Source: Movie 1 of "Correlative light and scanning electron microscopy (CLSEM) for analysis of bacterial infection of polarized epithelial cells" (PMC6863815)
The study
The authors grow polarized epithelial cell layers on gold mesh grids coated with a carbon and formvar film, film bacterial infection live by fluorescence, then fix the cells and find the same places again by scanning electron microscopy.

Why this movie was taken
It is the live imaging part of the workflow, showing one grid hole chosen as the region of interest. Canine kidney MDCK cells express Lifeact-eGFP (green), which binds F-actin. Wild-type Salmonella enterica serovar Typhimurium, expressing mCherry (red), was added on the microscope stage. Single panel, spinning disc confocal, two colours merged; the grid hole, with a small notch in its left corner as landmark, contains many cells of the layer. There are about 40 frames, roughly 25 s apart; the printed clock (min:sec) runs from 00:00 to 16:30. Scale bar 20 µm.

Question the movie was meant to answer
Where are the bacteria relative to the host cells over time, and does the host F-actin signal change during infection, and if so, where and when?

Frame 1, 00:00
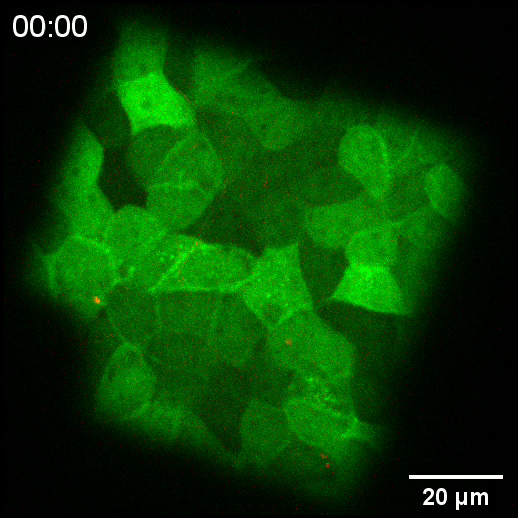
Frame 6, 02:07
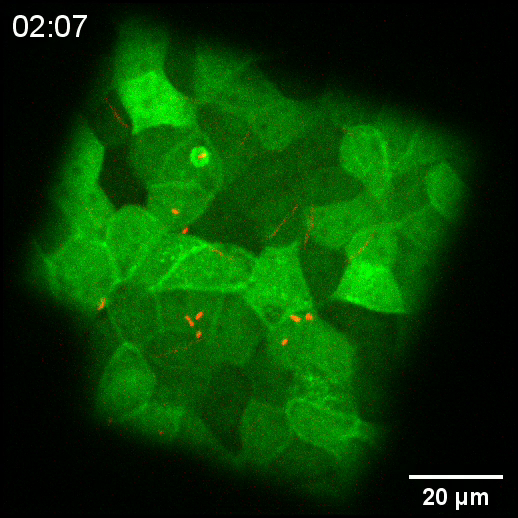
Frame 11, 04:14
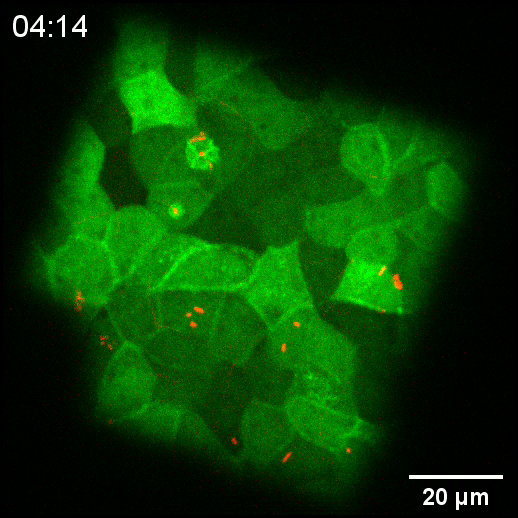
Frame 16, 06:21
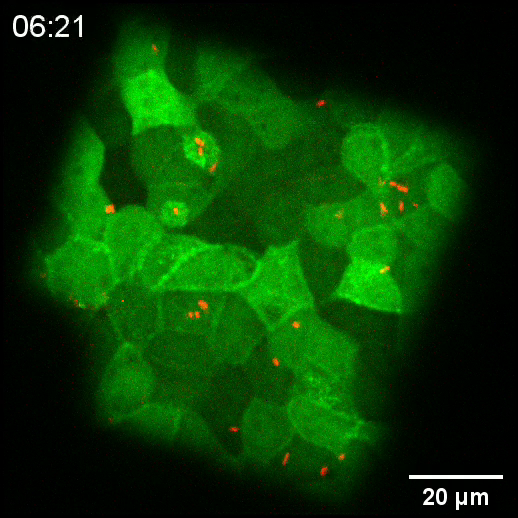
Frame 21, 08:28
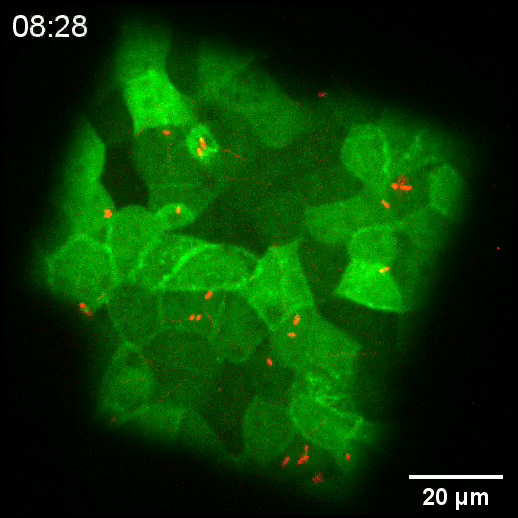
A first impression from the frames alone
The infected cells' outline and contrast fade during ruffling and return as the ruffles subside. At 00:00 the curved edge of the first host and its contrast with the dim neighbour are clear. From about 04:39 to 09:18 the edge is faint and the host is nearly as dim as its neighbour. From 09:44 the rounded outline returns and stays. Borders elsewhere show no matching dip, so whole-field focus drift is unlikely. The host may thin or sink while membrane and probe go into the ruffle, then bulge again. It may also lose cortical actin temporarily. The effect spans the whole cell although the ruffle is local.

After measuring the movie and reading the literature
Salmonella-ruffled cells dim all over, then recover
In two of two kidney cells filmed through a whole Salmonella-induced ruffle, the actin-reporter glow of the rest of the cell dropped by about a sixth to a fifth and came back as the ruffle subsided, but one cell with no visible ruffle did much the same, so the fade alone does not prove a ruffle caused it.

Salmonella entering an epithelial cell raises an actin-rich ruffle at one spot. Does the rest of that cell change? In this movie it does, but the specificity is weaker than first claimed.

Two cells can be followed through a whole ruffle, and both fade and recover. The first host loses 19% of its Lifeact signal away from the ruffle and returns to 98%; the second loses 16.5% and returns to 99%. The first dims from frames 6-7 after ruffling at frames 4-5, the second from frame 12 after ruffling at frame 9. The fade is slow, deepest at 08:53, and undone by about 12:00-13:30.

The claim needs three tests. Is it absent without ruffles? Mostly: in 22 control regions the dip-and-return score is within about 4%, except two. One dark cell chiefly declines. The other, an edge cell at lower left with no visible ruffle, fades about 16% and returns, outline included. This is a true counterexample to the first reader's remark that nothing elsewhere matches. Does it follow other ruffles? Clearly in one of three later cases: the central cell falls 8.7% beside flat neighbours. Two bright cells fall 4-6%, but a cell without a ruffle fell 5% over the same time. So the fall is clear in three of five ruffling cells, and none of the later three could be followed to recovery. Is it actin or cell height? This cannot be tested: there are no z-stacks, volume marker or mutant, and the only other movie is a crop of this one.

I favour cell-wide loss of apical or cortical actin signal during ruffling (about 55%), with a change in cell height or shape as the main rival (about 35%). The edge cell supports the rival. So does the lag: the first ruffle's area peaks at frame 10 but dimming continues to frame 22, when the summed signal of both hosts is 5% below baseline. The border between the hosts came back brighter, but other borders drift by as much without a marked ruffle, so I drop that claim.

The core is already known. A later paper from the same laboratory measured Lifeact decay distant from the ruffle in this cell line and proposed G-actin consumption (PMC10018140). It reports no restoration of the brush border; the source paper describes restoration within about 13 min. What remains is a measured, nearly complete return in two cells, whose cause is untested.

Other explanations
1. Change of cell height or shape relative to the imaged section, with or without a ruffle. About 35%. For: Q does it without a visible ruffle while its right neighbour stays flat; cytoplasm, border and edge fade together; summed signal is below baseline at the nadir. Against: onset follows each ruffle in A, B and I; outlines of A and B hardly move. It may be a consequence of ruffling, so it can coexist with the main explanation.

2. Local focus or film tilt. About 7%. For: the paper warns of vertical film movement; parts of the tissue shift up to about 4 px sideways, peaking near frame 26; some borders soften; dark cells E, N and the one left of F also decline 8-17% from the start. Against: A and B start at different times, and flat cells touch I and Q.

3. Bleaching or contrast illusion. About 3%. Absolute values fall and return; distant references are flat. The late overshoot of A minus C is partly C dimming.

4. Probe titration onto the ruffle without loss of actin elsewhere: not separable from the main explanation.

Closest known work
PMC10018140 (opened; figures not viewed): same laboratory, MDCK Lifeact-eGFP, wild-type Salmonella, spinning disc. Same: Lifeact signal distant to the ruffle decays in parallel with ruffle growth (14 invasion events per strain), the entire brush border is effaced, futile adhesion has no effect, and G-actin consumption is proposed. Differs: brush border not restored, reticular actin persists, basolateral actin unaltered. What is left as new here: near-complete return of the intensity (98-99%) in 2 cells within minutes. The source paper already states restoration in words.

PMC6863815 (source, opened): temporary microvilli disruption and restoration, no whole-cell intensity.

PMC11183102 (passages opened): persistent reticular actin and reduced microvilli recovery.

PMC11006906 (passages opened): membrane reservoirs feed ruffles; concerns membrane, not actin.

Lorkowski et al. (source reference 4) was not found by the search and not read.

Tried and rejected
F and G as clear repeats: downgraded after comparison with 22 control ROIs. Border overshoot as a ruffle effect: rejected, since border contrast also halves where I marked no ruffle and I's own borders weaken (27 to 19, 20 to 10). Left-edge cell as a sixth ruffling case: bacteria with small actin patches at frames 28-34 and no clear ring; its cytoplasm did not fall, so if it counts it is a case against. Movie 2 as a replicate: a crop. Outline tracking for area: one tracker jumped to the ruffle, so only gross stability is claimed. Microvilli texture: unusable, compression smooths later frames. Saturation, global intensity change and duplicated-frame runs: not found.

